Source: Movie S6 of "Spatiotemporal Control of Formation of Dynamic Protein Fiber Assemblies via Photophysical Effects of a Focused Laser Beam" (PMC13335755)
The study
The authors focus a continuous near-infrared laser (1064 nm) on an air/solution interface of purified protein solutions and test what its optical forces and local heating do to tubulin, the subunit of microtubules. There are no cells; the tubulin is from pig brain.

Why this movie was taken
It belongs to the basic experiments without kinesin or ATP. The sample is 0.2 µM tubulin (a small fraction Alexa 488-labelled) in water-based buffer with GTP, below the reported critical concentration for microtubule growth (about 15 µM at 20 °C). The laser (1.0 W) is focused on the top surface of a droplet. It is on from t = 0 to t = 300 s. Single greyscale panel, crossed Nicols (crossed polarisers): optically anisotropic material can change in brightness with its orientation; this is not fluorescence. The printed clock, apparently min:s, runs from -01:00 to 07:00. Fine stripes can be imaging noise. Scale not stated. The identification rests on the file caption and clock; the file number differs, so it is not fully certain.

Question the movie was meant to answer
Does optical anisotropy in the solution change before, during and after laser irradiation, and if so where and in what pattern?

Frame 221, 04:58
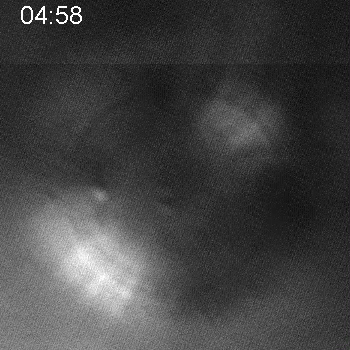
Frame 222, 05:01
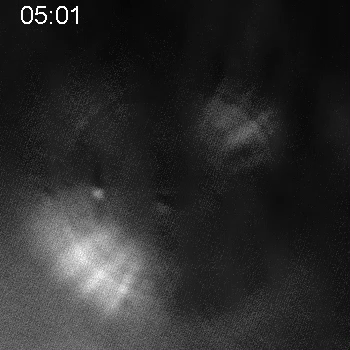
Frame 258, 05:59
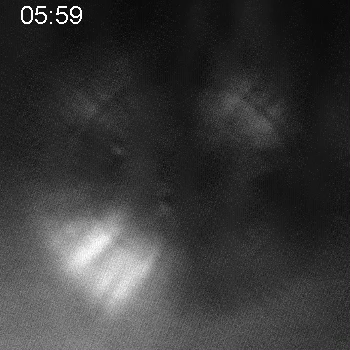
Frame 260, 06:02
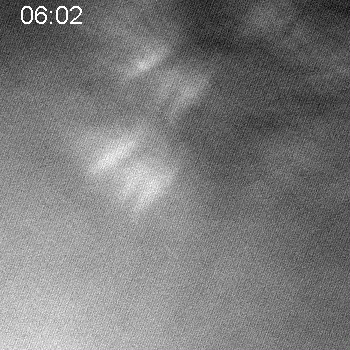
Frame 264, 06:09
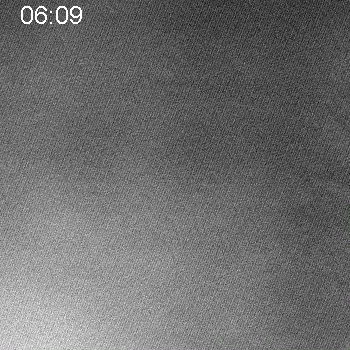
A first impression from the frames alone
After shut-off the film appears to turn as one piece while the bright lobes stay fixed. Seen: between about 05:25 and 05:59 the speck moves clockwise as displayed, at nearly constant distance from the central feature, which hardly moves. Over the same time a streak at the far edge of the stronger lobe (05:25) seems to become its dominant streak (05:37) and moves the same way around the centre; its long axis also tilts clockwise. By my rough reading of the contact sheets both turn about 30 degrees, fastest between 05:25 and 05:49. The weaker lobe's radial streak shifts clockwise toward the dark sector and is lost. The lobes themselves keep their axes. Inference: the film rotates nearly rigidly under a fixed extinction pattern. This would explain together what the notes treated as three things: loose speck, rearranged creases and lost streak. It would also be an accidental sample-rotation test. A radially or tangentially ordered disc should keep its cross fixed to the polarisers, whereas patches each with one fixed axis should carry their brightness around. The laser was off, so direct optical torque is not the immediate driver; residual swirl, evaporation flow, released film stress or a rotated stage are candidates.

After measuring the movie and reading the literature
Laser-held microtubule disc turns under fixed polarisation cross
In two of two dilute tubulin discs followed, the disc of fibres turned by tens of degrees nearly as one piece about the laser focus, and in the disc filmed between crossed polarisers the bright and dark sectors stayed put; what drives the turning is untested.

First, what was not tested: no movie records the laser, its polarisation or the surface flow, so the cause of the turning is open. The time of laser-off in the main movie is inferred, and the 20 µM movie is too coarse a control to show concentration dependence.

What is seen: the first reader's observation holds. Between 05:27 and 05:59 a speck moves about 32 degrees clockwise around a nearly stationary centre, and streaks in the strong lobe move 24 to 30 degrees the same way. The weak lobe's main streak moves 13.5 degrees, dims and is lost toward the dark sector. In the fastest part, registration needs a rotation: correlation 0.73-0.82 with it, 0.47-0.65 without. The fourfold extinction pattern moves less than one degree and the strong lobe's centre a few degrees the other way. This is expected of a disc with radial or tangential order. It is one disc. Sectors differ by several degrees, one weak-lobe streak moves only 15 degrees, and some tracks are lost, so 'nearly rigid' is the limit.

A second dilute disc, filmed in S4 and S5, also turns: 2 of 2 dilute discs. In S4, three annuli and four quadrants of radial fibres move together. The r50-85 annulus turns about 51 degrees anticlockwise, returns 11, then turns anticlockwise again, all before 04:41. That is within the paper's stated irradiation, so turning is not confined to after shut-off. Reversal is seen in 1 of 2 discs.

For the main movie the timing is less certain. S5 fluorescent area grows 17% from 05:01 to 06:02, all three dilute movies lose the disc at 06:02-06:04, and 20 µM discs leave within seconds of switch-off. The paper's '300 s' panels carry a stamp that appears to read 05:59. Against this stand the written 300 s, a brightness drop at 05:00, no growth of the main-movie disc after 05:00 and a small late dip in S5 signal. I put laser-on at about 80% and would ask the authors.

The paper reports radial order and a release that 'looks like a rotation of an umbrella-shaped object', which is tipping, not this motion. Fig. 1 was examined; figures of other experiments and supplementary figure pages were not. The nearest opened work is the reversing rotation of trapped nematic droplets under an infrared laser. What remains new is the object and setting: a growing, kinesin-free tubulin disc at an air/water surface. The fixed cross itself is textbook optics.

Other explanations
- Texture fades and reappears without moving (about 5%): ridge tracks and step correlations speak against it; upper-left and some streak tracks do fail.
- Stage or camera turned (about 3%): illumination gradient stays fixed, pivot is the focus, S4 reverses smoothly; not formally excluded for the main movie.
- Translation or refocus only (about 3%): translation-only fits are worse at 240-246, though jumps and refocus occur at 246-249.
- Free turning after switch-off, the first reader's timing (about 20% for the main movie): possible if 300 s is right; it cannot explain S4, which turned before 04:41.
- Patches each with one fixed axis (about 5%): their brightness should travel with the texture; the envelope does not.
- Lehmann-like heat-flux torque or polarisation torque as drive: possible, untested.

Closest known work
Nearest opened: PMC8306553. A radial achiral nematic droplet in a linearly polarised 1064 nm trap rotates and reverses with laser power, attributed to heat flux. Same: trapped radial birefringent object, infrared trap, reversal. Differs: liquid-crystal droplet in a cell, continuous orbiting of a defect, reversal on raising power. Left as new: slow irregular turning of a growing, kinesin-free tubulin disc at an air/water surface at nominally constant power.
PMC13335755 (source, opened): same movies, reports radial order, not the turning.
PMC7147791 (opened, keyword passages): tubulin spherulites with Maltese crosses in evaporating droplets at 45-180 µM; no laser, and no turning in the passages returned.
PMC5013277 and PMC5054428 (abstracts only): rotation of chiral birefringent particles in elliptically polarised traps; Marangoni flow from laser heating.
A Maltese cross staying with the polarisers when a radial object is turned is established textbook optics.

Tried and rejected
- Free circle fit of the speck path: centre y 163, x 90, poorly conditioned, not used as pivot.
- Chained sector correlations: lock onto neighbours or the fixed lobe window after 246; direct correlation to frame 239 jumps by one streak spacing after about 249.
- Coarse 4-frame steps in S4: misleading for the outer annulus at the start; redone frame by frame.
- S4 and S5 before about frame 88: annuli disagree, no rotation claimed.
- Dating laser-off by a mid-scan step: inconclusive; the main movie has one at 04:58, S4 has them at frames 145 and 166 (about 05:59).
- S1 as a concentration control: steps rounded to 0.5 deg, only 20 intervals, and its kymograph shows some streaks drifting by several degrees in differing directions. My earlier 'one degree or less' was too strong and is withdrawn; not rerun.
- S3 fourfold phase constant at 44.4-44.8 deg, but no texture to show whether the disc turned.

